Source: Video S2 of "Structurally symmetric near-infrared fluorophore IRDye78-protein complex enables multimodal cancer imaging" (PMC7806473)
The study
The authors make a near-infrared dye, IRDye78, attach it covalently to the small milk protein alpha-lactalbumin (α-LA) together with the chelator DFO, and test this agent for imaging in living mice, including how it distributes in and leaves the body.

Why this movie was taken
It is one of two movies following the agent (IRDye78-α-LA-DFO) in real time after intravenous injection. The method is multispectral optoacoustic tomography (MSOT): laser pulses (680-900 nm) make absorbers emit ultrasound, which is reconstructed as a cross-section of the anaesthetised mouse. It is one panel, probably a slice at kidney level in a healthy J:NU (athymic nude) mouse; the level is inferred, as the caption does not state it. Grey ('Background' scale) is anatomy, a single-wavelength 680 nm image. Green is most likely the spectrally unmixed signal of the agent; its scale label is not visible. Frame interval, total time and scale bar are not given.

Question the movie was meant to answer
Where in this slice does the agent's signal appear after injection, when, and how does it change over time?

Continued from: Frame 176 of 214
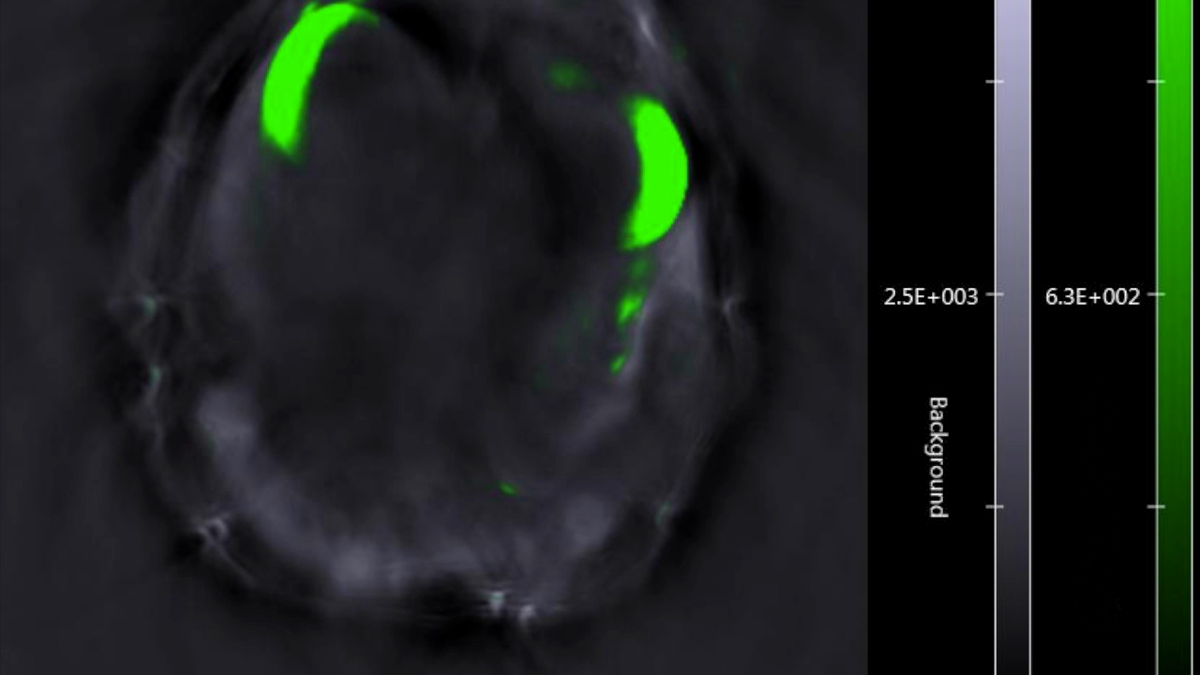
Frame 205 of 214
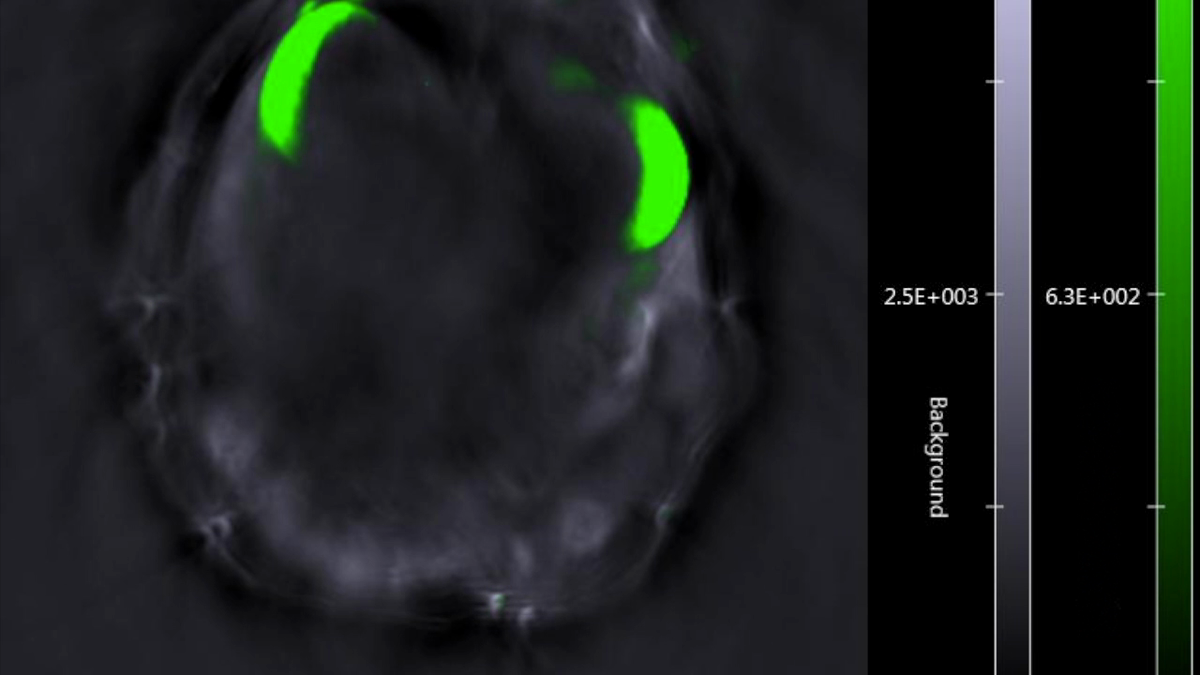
Both probable kidneys still hold the agent as the recording nears its end, with saturated crescents that barely change in outline. Retention with no visible washout remains best explained by filtered protein captured in proximal tubule cells, although saturation could hide a modest loss and this signal cannot show whether the protein is inside cells. The focus toward the midline changes more than at any time since it formed: it brightens to nearly twice its earlier level over several acquisitions, then falls below it, staying in place. A renal pelvis filling and emptying would do this, but so would a small movement of the kidney relative to the imaged slice.

Movement is a real alternative because the tissue nearby changes at the same time. The blood-rich band bends and sharpens, probably as bowel or a neighbouring organ moves. As its inner-edge specks fade, a spot brightens on the outer edge and the patch near the kidney tip stretches into a thin trail. Both last about four acquisitions while the focus is bright, then fade together, and the flank flares briefly in the same period. A shared change of position explains this better than agent entering separate tissues. The patch I called steadier weakens but remains, so it could still be labelled kidney edge. Neither gut nor body wall shows sustained accumulation.

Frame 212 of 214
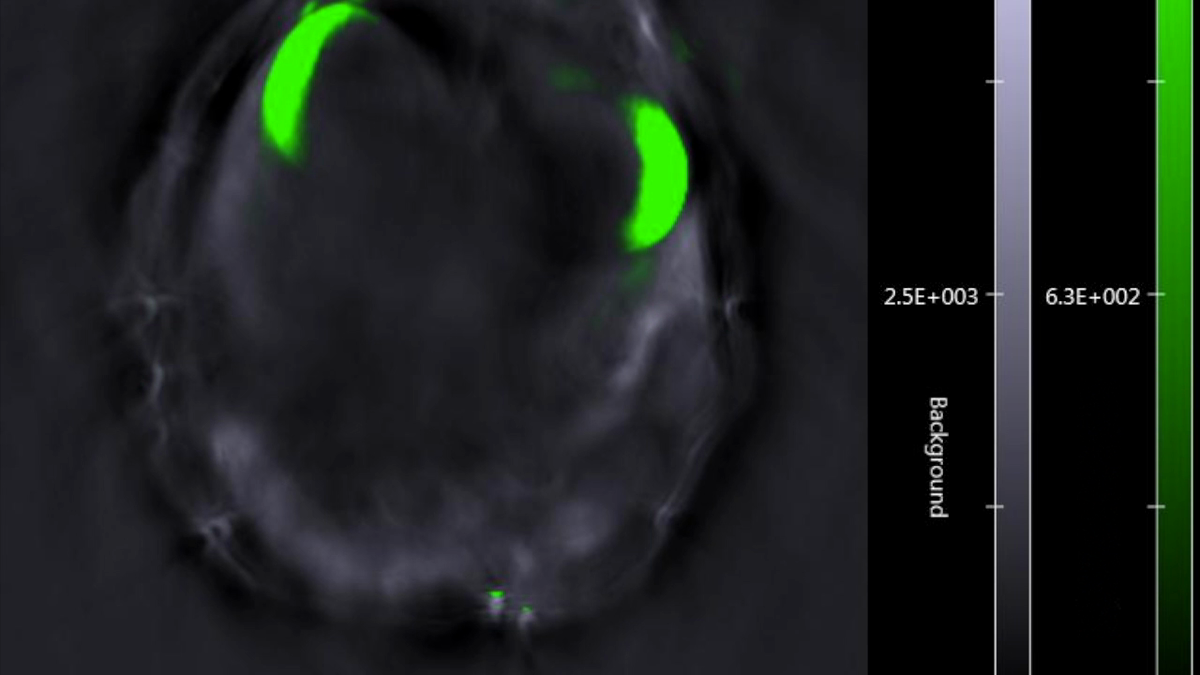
Both probable kidneys still hold the agent as the recording closes, their saturated crescents only 2-4% smaller in strongly labelled area, within the range of earlier shifts. This remains consistent with filtered protein held in proximal tubule cells, though saturation would hide a modest loss. The focus toward the midline fades further and does not extend. It may be emptying or slipping out of the slice. The companion movie's bladder holds its largest signal now, so excreted dye is probably collecting there, but this slice does not show a bolus leaving.

Specks flare along the inner edge of the blood-rich band while the band changes shape, and a spot lights up in the nearby flank wall at the same time. Both then vanish together, and the weak patch below the kidney tip brightens and fades with them. Agent moving into bowel would not appear and clear at separate tissues in step. The near-identical pictures during the flare are one acquisition held for three frames, so a single disturbed measurement, probably from breathing or gut movement, explains it. The belly-wall specks change position on bright superficial structures, perhaps vessels, without spreading, so they too are probably unmixing error.

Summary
The agent travels in blood, and two organs, probably the kidneys, extract and hold it. The 214 frames show 60 acquisitions, each held for three or four frames. Paired crescents appear just inside the body wall on opposite sides of the trunk in the same acquisition (frame 12). One then rises more slowly, but by frame 23 both reach the top of the display scale. Their strongly labelled area keeps growing, fast to about frame 48 and slowly to about frame 150, then levels off through frame 212 apart from small shifts, probably with breathing.

From other work, small filtered proteins are recovered by proximal tubule cells through megalin and cubilin; FABP4, of similar size, collects there within ten minutes (PMC6219568). Rapid paired arrival, outer-rim location and lack of visible washout fit that route, but the movie cannot resolve filtration, endocytosis or cell type. Brief specks along the blood-rich band and belly wall come and go as tissue moves, so they are probably unmixing errors. A flank patch differs: it appears by frame 16 and has gone by about frame 123, so it may be agent clearing from blood or flank tissue.

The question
The movie answers this partly. It clearly shows where: two outward-facing crescents, probably renal cortex, absent until frame 12 and bright in both organs by frame 23. Frames 48, 91, 176 and 212 show sustained signal. Elsewhere only a weak focus toward the midline, from about frame 19, and a faint patch beyond one kidney's tip, from about frame 84, last to the end.

Real timing remains unknown because no frame interval is given. Saturation hides the peak and any modest loss. Kidney identity is inferred from position and pairing. Weak signal over liver, gut or deep vessels does not exclude agent there, because light fades with depth. This slice alone does not demonstrate excretion. The paper's companion movie, apparently at bladder level, shows a bladder filling from about frame 23 to the end, three acquisitions after the kidneys light up if both come from one scan, as the matching acquisition count suggests. Dye therefore probably reaches urine early, while much stays in the kidneys. The signal cannot show whether the excreted dye is still attached to intact protein.

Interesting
First, one probable kidney lags the other after an equally faint start at frame 12, and catches up by frame 23. This could reflect unequal perfusion, or merely different depth, slice position or light delivery; that kidney is also cut by the picture edge. I am confident of the displayed lag, but not of a physiological cause. Unsaturated time curves in several mice, repeated after repositioning and with a perfusion dye, would test it.

Second, strong signal stays in the outer rim even while that rim slowly widens to about frame 150. Cortical tubule cells may retain the protein, but shading by the bright rim could hide medulla and pelvis. My confidence in cortical retention is moderate. Kidney sections with tubule markers, and megalin-deficient or lysine-blocked mice, would test it.

Third, the focus toward the midline emerges between frames 19 and 23, after the cortex and close to the bladder's first signal. It nearly doubles around frames 180-194, then falls by more than half by frame 212. Pelvis or ureter is now the likeliest reading, since filtered dye elsewhere marks cortex first and pelvis later (PMC3266258). My confidence is moderate for that identity but low for the late change being urine flow, because nearby tissue moved at the same time. Adjacent slices, urine assays for intact protein and a ureter-tracing dye could separate these.

